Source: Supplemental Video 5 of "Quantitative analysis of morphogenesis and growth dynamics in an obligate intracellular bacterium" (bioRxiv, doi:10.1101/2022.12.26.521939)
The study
The authors develop imaging methods to measure the shape, division and population growth of Rickettsia parkeri, a bacterium that multiplies only inside host cells, in cultured epithelial cells.

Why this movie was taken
It belongs to a plate-reader growth assay comparing bacteria that make only blue fluorescent protein (TagBFP) with bacteria that also make a tagged division protein, ZapA-mNeonGreen. This is the TagBFP-only strain in A549 human lung epithelial cells, infected about 24 h before imaging. It is a single grey phase-contrast view; the BFP signal is in a companion movie and is not shown here. Images were taken with a 20x objective at 33 °C and 5% CO2; the methods describe stitching, background flattening and focus-stacked projection of 10 slices. The printed clock (h:min:s) runs from 0:00:00 to 54:00:18 and counts imaging time. The stated interval is 3 h, but the file has about 55 distinct frames, so the frame interval is uncertain. Scale bar 100 µm.

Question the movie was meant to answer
What does the host cell layer look like over about 54 h of imaging while the growth of these bacteria is being measured?

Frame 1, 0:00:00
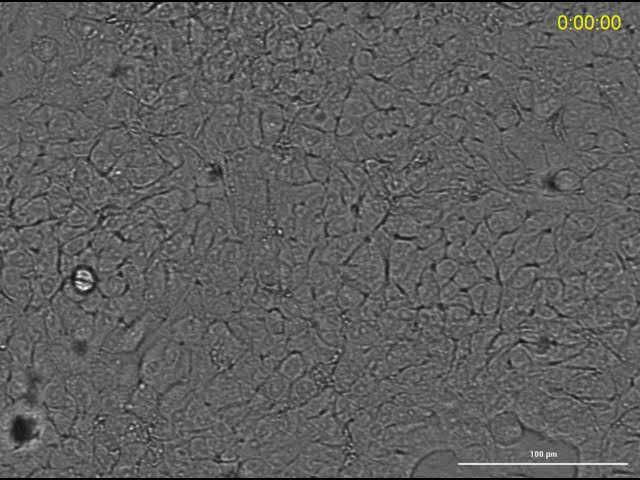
The system is a sheet of A549 lung epithelial cells carrying a parasite that cannot multiply without them. In other work, Rickettsia parkeri enters a cell, escapes its vacuole and divides in the cytosol, drawing on host metabolites; it uses actin to move and pushes into neighbours through their membranes, so it can spread without first lysing its host. Host survival therefore sets how much room and time the bacteria have. This strain makes only TagBFP and serves as the comparison for bacteria that also carry ZapA-mNeonGreen; this view reports on the hosts, not bacterial number.

About 24 h after infection, the epithelium is still intact. Flattened, polygonal to elongated cells meet along nearly continuous borders, and many show faint nuclear outlines. The sheet is nearly confluent, with a smooth-edged, apparently cell-free gap at the lower margin. One cell has rounded up, about 12 µm across and strongly refractile, with a dark band across its middle; it is probably in mitosis, though a dying cell can also round up. Scattered granular clusters could be vesicles, stressed cells or debris. Individual rickettsiae cannot be identified in phase contrast here, so infection has not yet visibly disrupted the layer, but its extent is unknown.

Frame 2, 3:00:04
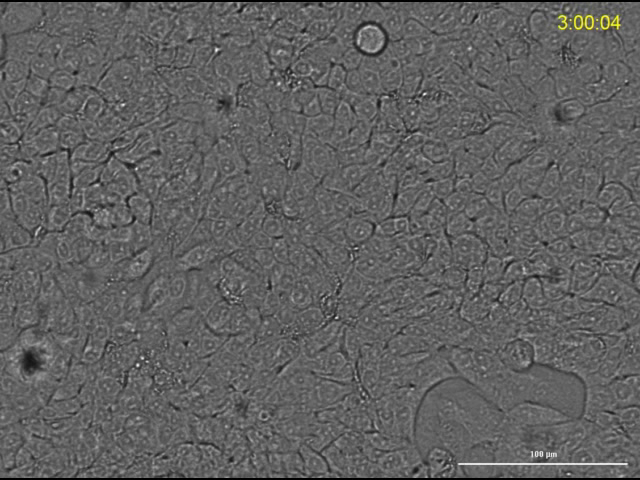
The epithelium is still holding together and its cells are still rounding and flattening one by one, with no sign of spreading lysis about 27 h after infection. The view has shifted by roughly 40 µm, so cells must be matched by their neighbours. Where the refractile cell sat, there is now a low, granular patch enclosed by curved borders. That fits a cell that finished mitosis and re-spread, though a dying, blebbing cell remains possible because two daughters cannot be clearly resolved.

Elsewhere, a previously flat part of the sheet now holds a smooth, round cell about 18 µm across. Its even outline favours mitotic rounding, in which cortical actomyosin tension and osmotic pressure make a cell spherical.

The gap's shared edges have barely moved, so neighbours are not visibly closing it. The earlier "cell-free" label may be partly wrong: one lobe, now more fully in view, contains faint nucleus-like texture, suggesting a very thin, spread cell.

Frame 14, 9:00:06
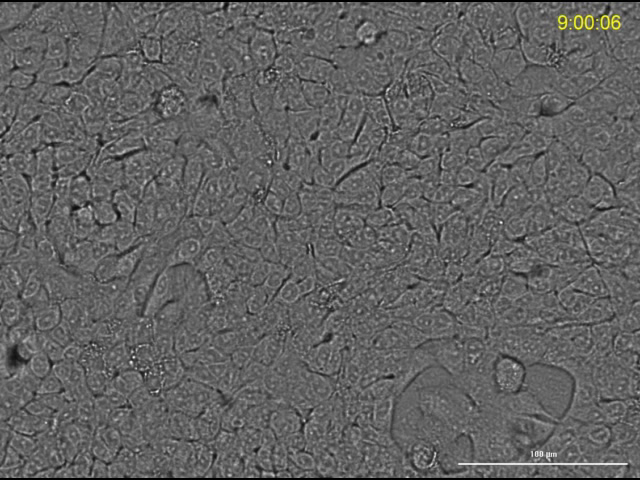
The epithelium is still mostly joined about 33 h after infection, and it is both dividing and losing cells. By 6 h the smooth round cell had lengthened to about 20 by 16 µm and held parallel dark bars across its middle, as when two chromosome sets separate in anaphase, so mitosis is the better reading. At 9 h its site holds one ragged, refractile cell about 13 µm across among flat neighbours. It could be a daughter still re-spreading, but no sister can be identified, so shrinkage after a failed division remains possible.

Death is also likely. A bubbly, blebbed cell about 17 µm across now stands above the sheet, and a granular cell at the rim of the lower gap has become rounder and more refractile. Two rough, touching bodies at the upper left at 6 h had gone by 9 h without leaving a hole, so they were probably dead cells lying above the layer.

A smooth, arched clearing about 40 µm wide has opened where cells were continuous. Neighbours probably pulled back there, though a thin lamella or fluid-lifted blister could look alike. The older gap's outer edges have also drawn about 6 µm further apart. Infection could cause these losses, but crowding or normal turnover could too, and no uninfected control is shown.

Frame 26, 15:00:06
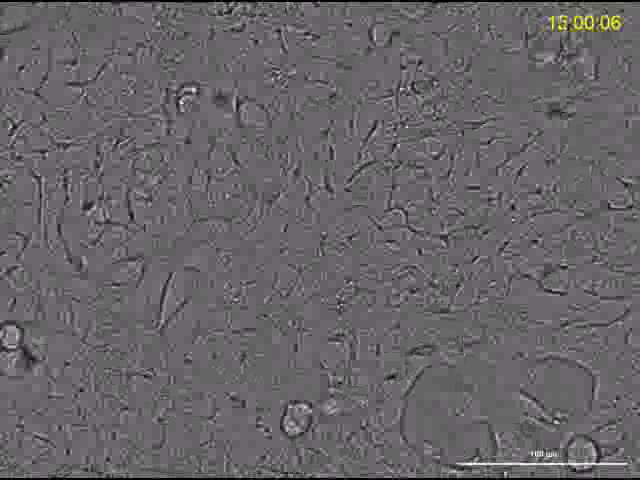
The epithelium is losing cells one at a time about 39 h after infection, which fits scattered death better than spreading lysis. The blebbed cell that stood above the sheet collapsed by 12 h into a small, refractile remnant, still present now. A granular cell at the rim of the lower gap shrank to about 12 µm by 12 h and is now gone, so it probably detached. Shrinkage and blebbing suggest apoptosis, but phase contrast cannot establish the pathway or whether these cells were infected.

Rounding also continues. A cell left of the gap became a smooth sphere about 19 µm wide by 12 h and now looks lobed inside, fitting either blebbing after rounding or a late division. Two more round cells have appeared, at the gap's lower rim and the sheet's left edge.

The gap is widening slowly: its outer edges are about 6 µm further apart than at 9 h and about 12 µm further than at 3 h, so its neighbours are drawing back rather than closing it. The arched clearing has not enlarged. Compression has erased fine borders, so their apparent loss is not evidence of lysis.

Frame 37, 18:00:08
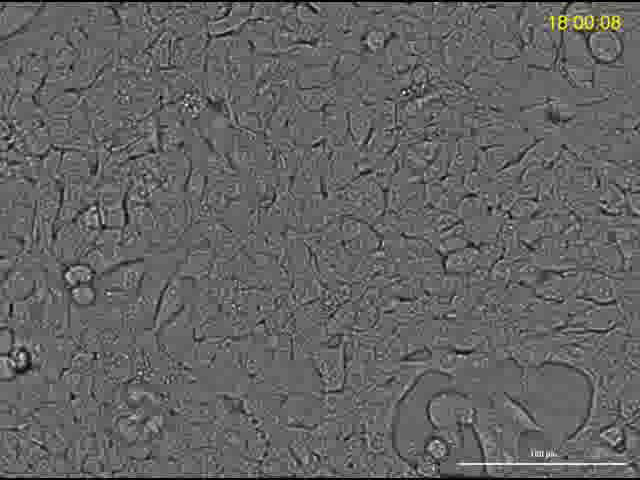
The epithelium is still turning over cell by cell about 42 h after infection, with no spreading front of lysis. The sharper image restores many polygonal borders, so their earlier loss was compression. Near the left edge, two round cells about 17 and 13 µm across now sit pressed together. They probably are daughters in late cytokinesis, though two dying neighbours or one lobed, blebbing cell could look similar. Another smooth sphere, about 19 µm wide, has rounded up at the upper right.

Loss continues too. The blebbed cell's remnant has become a cluster of refractile grains, consistent with fragmentation. A blurred, coarsely granular mass about 28 µm across has appeared toward the lower left, probably a dead cell or fragments lying above the layer. The lobed cell left of the gap and the sphere at its lower rim are no longer at their sites, so each either re-spread or detached.

Inside the gap, a rounded lobe roughly 30 µm wide now has a clear edge, probably a lamella from a cell spreading in from below. Beside it lies a granular round cell. The gap's outer rim has edged slightly further outward, so neighbours still are not closing it together.

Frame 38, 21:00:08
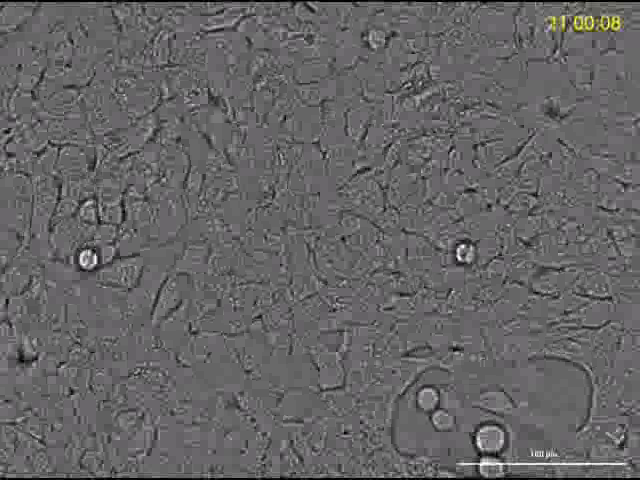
The epithelium is still exchanging cells one at a time about 45 h after infection, with the busiest change now among the loosely spread cells in the gap. The rounded lobe there has gone, probably because its cell withdrew the lamella while rounding. Two touching spheres, each about 13 µm across, now sit where the lobe was; their matched size fits daughters in late division. A second stacked pair, the fully visible member about 18 µm wide, lies at the lower edge. Paired dying cells could look alike, and re-spreading would distinguish them.

The pair near the left edge is no longer visible. A single bright sphere about 12 µm wide sits slightly above its site, so my late-cytokinesis reading is less secure: daughters may have flattened, or one may have shrunk. Another compact, refractile cell has appeared right of centre. The upper-right sphere has left its site, by re-spreading or detaching. The gap's outer rim remains nearly unchanged, so this turnover is not yet opening the sheet.

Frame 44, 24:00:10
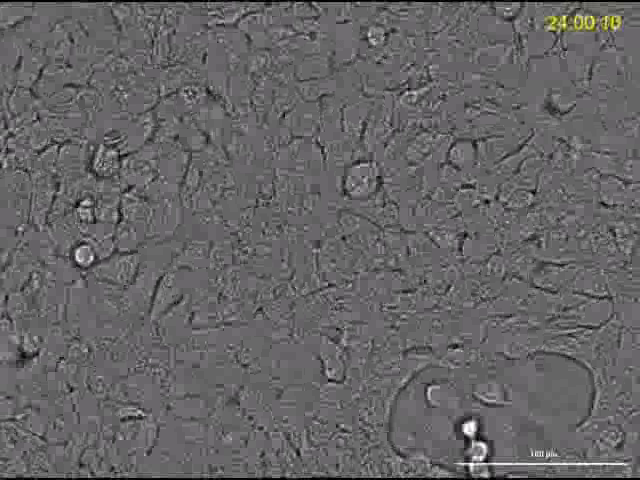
The epithelium is still losing cells singly about 48 h after infection, and the cells in the gap now look more like they are dying than dividing. The stacked pair at its lower edge has been replaced by very refractile, compact bodies about 10–11 µm across, where the fully visible sphere had been about 18 µm. Two daughters of that size would hold less than half its volume, so shrinkage by water and ion loss, as in apoptosis, fits better than cytokinesis if these are the same cells.

The matched 13 µm spheres are no longer visible as a pair; only an arc remains, possibly compression residue, so re-spreading is not shown and my division reading stays unproven. The compact cell right of centre has also gone, probably detached, without leaving an obvious hole.

Meanwhile, a round, textured cell about 21 µm wide has appeared near the centre; its size suits early mitotic rounding, but swelling is possible. The left sphere persists at about 12 µm, and the gap's outer rim still holds.

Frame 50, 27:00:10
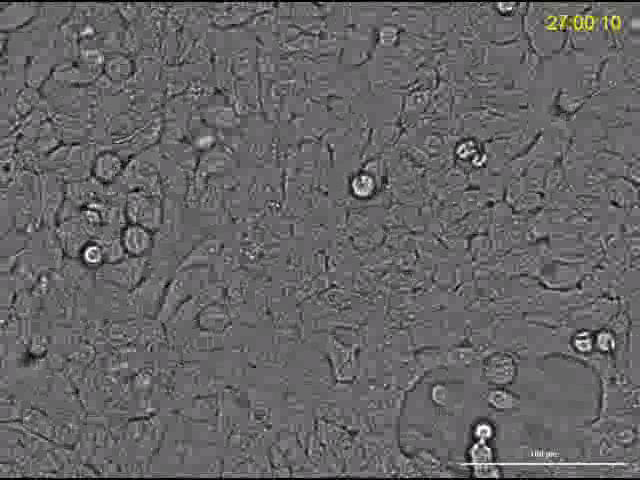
The epithelium is now rounding more cells at once, about 51 h after infection, but they remain scattered among joined neighbours, so single-cell turnover still fits better than a lytic front. Near the left edge, several round cells about 16-18 µm across now cluster above and beside the persistent 12 µm sphere. Local stress, perhaps from spreading infection, could round neighbours together, but so could coincident mitoses.

The textured central cell has gone from about 21 to 15 µm and become strongly refractile. It may have finished rounding for mitosis, but if it was already spherical it has lost over half its volume, which favours death. The outlined cell to its right is now a bright body with a smaller lobe, and such unequal parts suggest blebbing. By contrast, two matched spheres of about 12 µm touch beside the gap, probably daughters in late division.

A rounded cell about 20 µm wide now bulges from the gap's upper rim, yet the rest of that rim holds.

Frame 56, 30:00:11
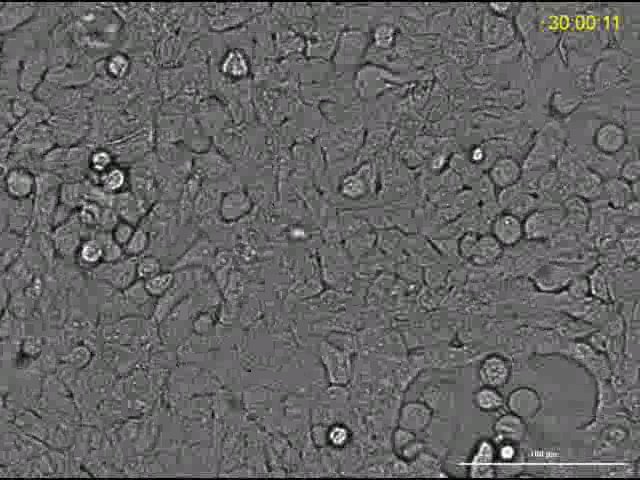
The epithelium is now rounding or swelling across several areas about 54 h after infection, so purely isolated turnover fits less well, though most neighbours remain joined. Smooth, pale spheres about 17-19 µm wide have appeared in a group at the right and inside the gap. They could be cells rounding for mitosis, but low refractility also fits water-swollen cells or large membrane blisters. A compact refractile cell left of the gap has a paler lobe beside it, which suggests blistering. The previous image was blurrier, so some pale spheres may not be new.

Two touching refractile cells, about 12 and 14 µm, replace the 18 µm sphere near the left edge, probably daughters. The matched pair beside the gap is gone, and thin cells at that site permit re-spreading without proving it. The central refractile cell is flatter and tapered, weakening my death reading, whereas the lobed one has become a tiny bright remnant, supporting death. Rounded cells now line the gap's left rim, but the gap has not obviously widened.

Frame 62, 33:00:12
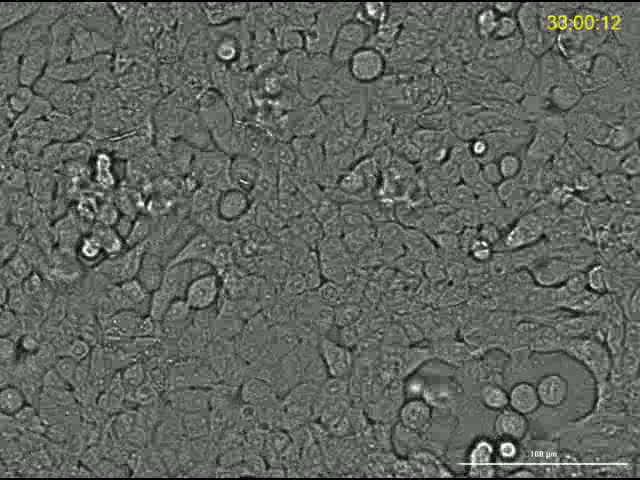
The epithelium is shedding and breaking down more cells about 57 h after infection, yet neighbouring cells still fill most of the sheet. Three loose clusters of refractile grains, each roughly 20 µm across, have appeared near the left group, beside the central cell and above it. They are probably fragments of dead cells lying above the layer, since no matching holes opened beneath them.

The touching pair near the left edge has become one ragged, dumbbell-shaped body about 20 µm long. Healthy daughters should separate and flatten, so my division reading now looks wrong and death fits better.

Most pale spheres at the right are gone, with flat cells at those sites; they either re-spread or were blisters that collapsed. Rounding continues, with a new smooth sphere about 20 µm wide near the top.

In the gap, two compact bodies have persisted since 24 h, supporting death, while paler round cells remain. The outer rim still holds.

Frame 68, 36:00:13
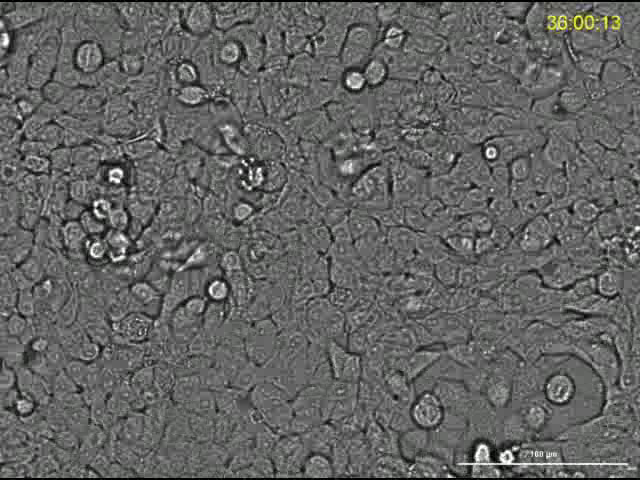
The epithelium is still dividing and dying side by side about 60 h after infection. The smooth 20 µm sphere near the top has given way to two touching round cells, each about 13 µm, probably daughters, though the greater refractility of one leaves shrinkage possible. At the upper left, a newly rounded cell about 17 µm wide has a band across its middle, resembling a metaphase plate.

Death continues at the left, where the dumbbell-shaped body is now one compact remnant of about 10 µm; its other part probably broke off. New refractile grains lie to its right and at the sheet's right edge, fitting further fragmentation. A lens-shaped cell below the left group has rounded to about 12 µm, small for mitosis and perhaps dying.

In the gap, the chain of pale spheres is down to one distinct round cell and fainter profiles, while another round cell persists at the left. Some probably flattened, which argues against terminal swelling for all of them, but detachment is possible. Thin cells with polygonal borders now show across the gap's left half, so mainly its right lobe still looks cell-free; they may have spread there or become easier to see in this sharper image. No spreading lysis appears.

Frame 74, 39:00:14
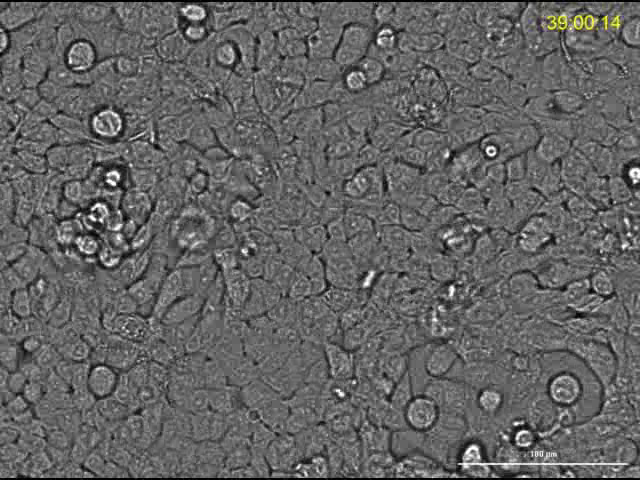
The epithelium is still renewing itself while it loses cells, about 63 h after infection. The touching pair near the top has become one smaller round cell and one flatter, polygonal cell, which fits division followed by uneven re-spreading. Another stacked pair at the upper edge now occupies roughly the site of a pale round cell, probably its daughters. Between the banded cell and the left group, a cell has newly rounded to about 18 µm with an oblique band across it, again resembling a metaphase plate. The earlier banded cell remains round, but its band is no longer clear; if it is the same cell, 3 h suggests slow or stalled mitosis.

The left group is becoming more lobed and ragged, fitting continued blebbing. To its right, a coarse, blurred granular ring about 27 µm across has appeared, probably a dead cell or fragments above the layer. The grain cluster beside the central cell has gone, probably by drifting away, and its site remains covered by cells. In the gap, two cells about 18 µm wide stay round, so they have not re-spread, while thin polygonal cells still occupy its left half and the rim of its right lobe holds.

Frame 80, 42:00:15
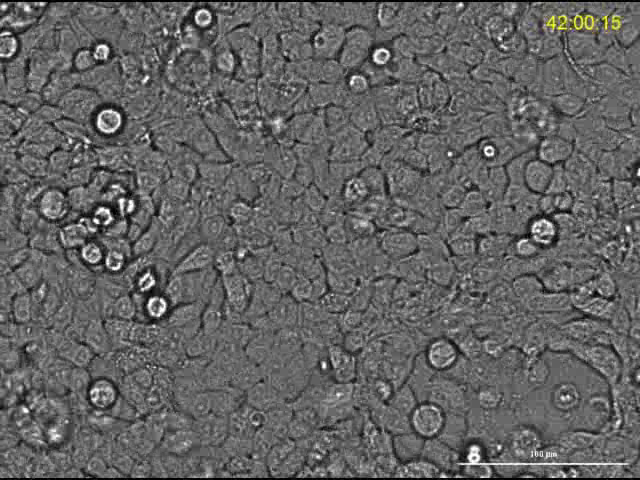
The epithelium is still dividing and shedding about 66 h after infection, and the sheet beneath the losses stays joined. The first banded cell at the upper left has become two touching bodies, about 12 and 10 µm across. It probably divided late, weakening my stalled-mitosis idea, though the smaller, brighter body could be dying. The second banded cell is still round after 3 h, slightly smaller and without a clear band, so slow mitosis or shrinkage is possible.

The left group has resolved into separate compact bodies, and two refractile cells about 12 µm wide now lie below it; they could be daughters or dying neighbours. At the right, a lens-shaped cell seems to have rounded to about 15 µm beside a paler lobe, fitting blebbing or unequal division.

Several grain clusters have left without opening holes, probably floating away. Coarser, low-contrast granular patches have replaced them as the commonest debris: one about 40 µm across lies at the lower left, others near the upper right and upper left. They are probably dead cells or their fragments, some above the layer. In the gap, one round cell has become a faint, smaller ring, flattening or collapsing, while another has rounded near the upper rim.

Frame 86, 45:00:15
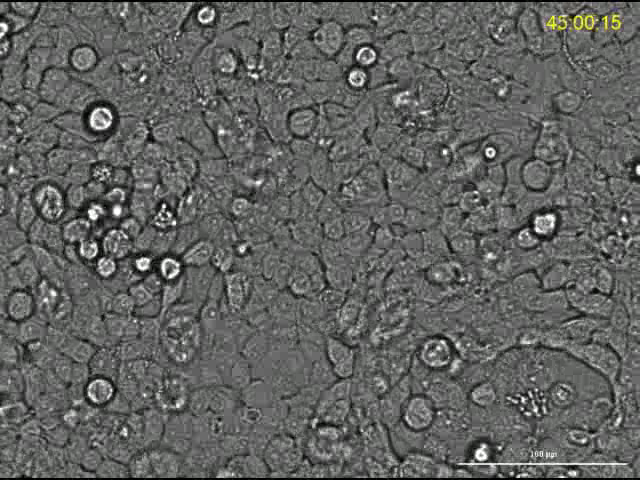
The balance is tipping toward death about 69 h after infection, yet joined cells still fill most of the sheet. The second banded cell has stayed round for 6 h and is now smaller, about 14 µm, and brighter, favouring stalled mitosis followed by shrinkage. The first banded cell's supposed daughters are now one smooth, pale sphere of about 15 µm. The brighter body has gone, so my late-division reading looks less secure. Near the top, the rounder of the two supposed daughters seen from 36 h is still refractile at about 12 µm, so that division is in doubt too.

Below the left group, one of the two refractile cells has shrunk to about 9 µm, which fits a dying cell better than a daughter. The group itself now holds small bright bodies, and grain clusters lie above and beside it, consistent with apoptotic fragmentation. At the right, the lobed cell has become compact and irregular, also favouring death.

Several coarse, low-contrast granular patches, roughly 20-30 µm wide, have appeared across the lower half; they may be dead, leaky cells or settled fragments. A cluster of refractile grains about 25 µm across has appeared in the gap, either a cell broken up there or drifted fragments. The gap's upper rim persists, so these losses are still not a spreading lytic front.

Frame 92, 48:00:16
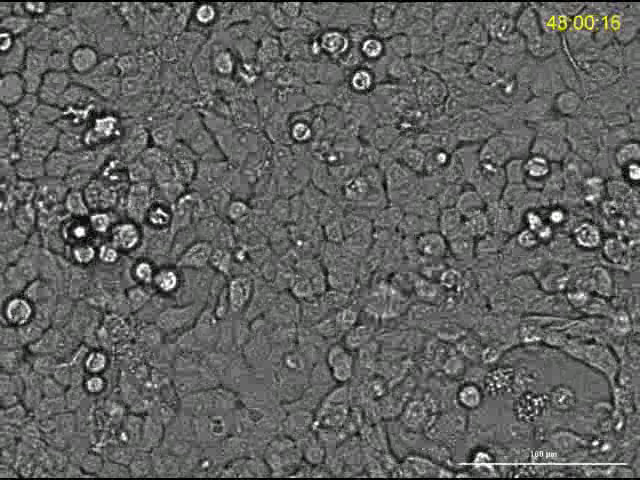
The hosts are breaking up faster about 72 h after infection, though still at scattered sites in a mostly joined sheet. The second banded cell, round for 9 h, is now a ragged body with loose fragments beside it, strengthening the reading of failed mitosis ending in death. At the right, the lobed cell has given way to several small bright bodies, as in apoptotic fragmentation. A second grain cluster lies in the gap, either another disintegrated cell or drifted remains.

Near the lower left, a sphere about 15 µm wide, round since about 39 h, has been replaced by two touching bodies of about 11 and 9 µm. Late division is possible, but together they hold only about two-thirds of its volume, so shrinkage and splitting of a dying cell fit at least as well. Below the left group, the smaller refractile cell is back to about 11 µm, so my shrinkage reading there was too firm.

At the gap's left, the site of a large round cell now holds a coarse granular patch about 24 µm wide, suggesting that it broke down rather than re-spread. Another round cell near the upper rim is no longer distinct and may have flattened or detached. The upper rim holds. Infection may drive the deaths, but this view cannot show that.

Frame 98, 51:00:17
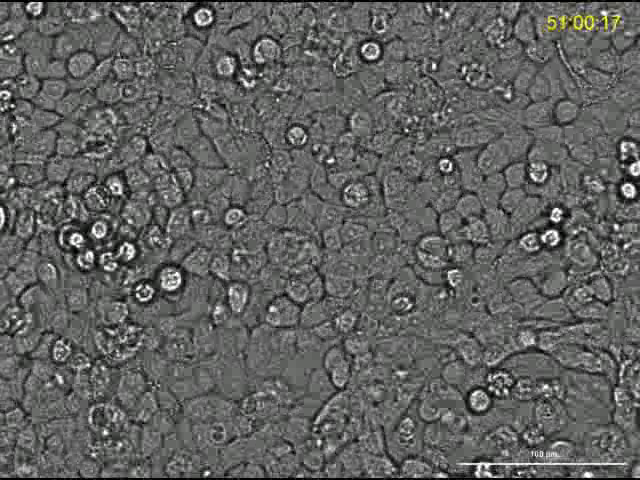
The hosts are dying in two recognisable forms about 75 h after infection: compact refractile bodies, and coarse, low-contrast granular patches about 20-25 µm wide, which had already appeared and are now numerous on the left. The patches may be dying cells whose membranes have become leaky, which would lower their refractility, though settled fragments or vacuolated living cells could look similar. One lies where the ragged second banded cell sat, fitting its final collapse.

The smooth sphere at the left edge is now a granular body, favouring death over mitosis. The touching pair near the lower left is gone, with a ragged body and a patch nearby, so death now fits that pair better than division. In the left group, the largest cell appears to have shrunk from about 16 to 11 µm.

Rounding continues near the centre and top, by mitosis or early death. The seams between joined cells are becoming thicker and darker, as if the cells were drawing up and growing taller. In the gap, one grain cluster has largely dispersed, and faint profiles suggest thin cells or remains. Its upper rim holds, and joined neighbours still span most of the sheet.

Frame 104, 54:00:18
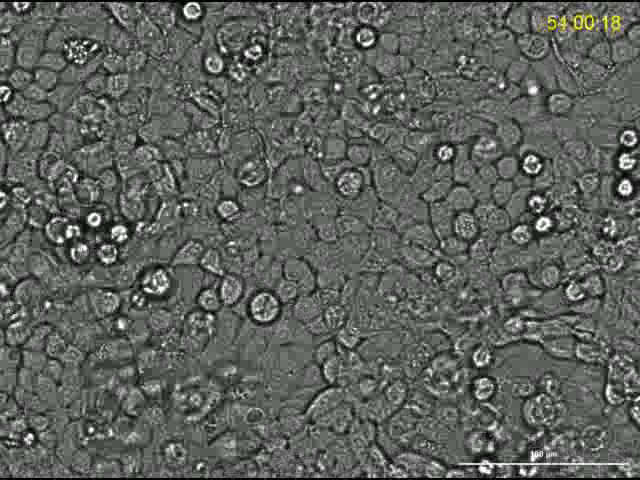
The hosts end the recording still mostly joined about 78 h after infection, but with more cells visibly failing; rounded or coarsely granular material now covers roughly a third of the field, against almost none at the start. At the upper left, a smooth, pale round cell about 17 µm wide has been replaced by refractile grains, so it probably fragmented, though drifting debris could have settled there. Below the left group, the smaller refractile cell is now a fragment and its larger neighbour is lobed, which favours death over division for that pair.

The left group's compact bodies persist without re-spreading. Toward the lower left, a broad, blurred granular mass about 70 µm across lies over the layer, probably fragments or dead cells floating above it. In the gap, a vesicle-filled cell about 20 µm wide looks swollen, and the upper rim holds.

Many of the joined cells are no longer flat. At the right they are domed, about 12-19 µm wide and separated by thick dark seams, so contraction or crowding is probably pulling them up before they detach.

A new smooth sphere about 18 µm across, left of centre, could be mitotic. Joined cells therefore still offer the bacteria potential hosts; whether infection drives the losses remains untested without an uninfected control.

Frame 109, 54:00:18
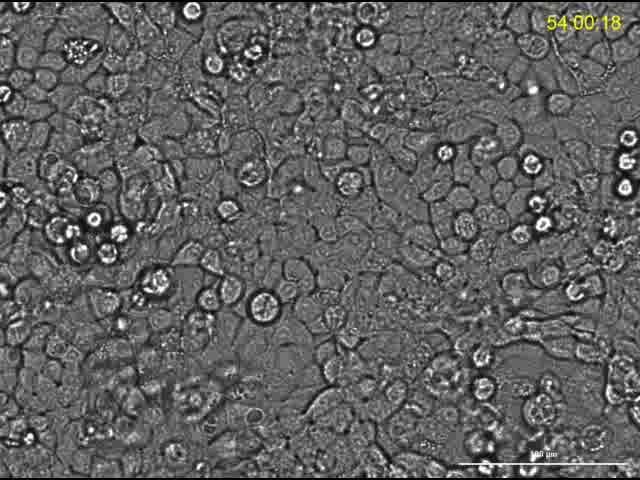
The host layer did not change here: the clock still reads 54:00:18, so this is the same moment about 78 h after infection held on screen, and no rate of death or division can be drawn from it.

The less compressed view does firm up the endpoint. Polygonal borders reappear between the refractile bodies across much of the upper and right parts of the sheet, so epithelial cells still join there, but many are domed and divided by thick dark seams rather than flat. The grain cluster at the upper left and the compact bodies of the left group remain distinct, supporting scattered fragmentation rather than a lytic front. The sphere left of centre has a smooth edge but a mottled interior without a clear metaphase plate, so mitosis there is uncertain; early mitosis or a vesicle-filled, stressed cell would both fit. Bacterial load, and whether it caused the losses, remains unseen in this view.

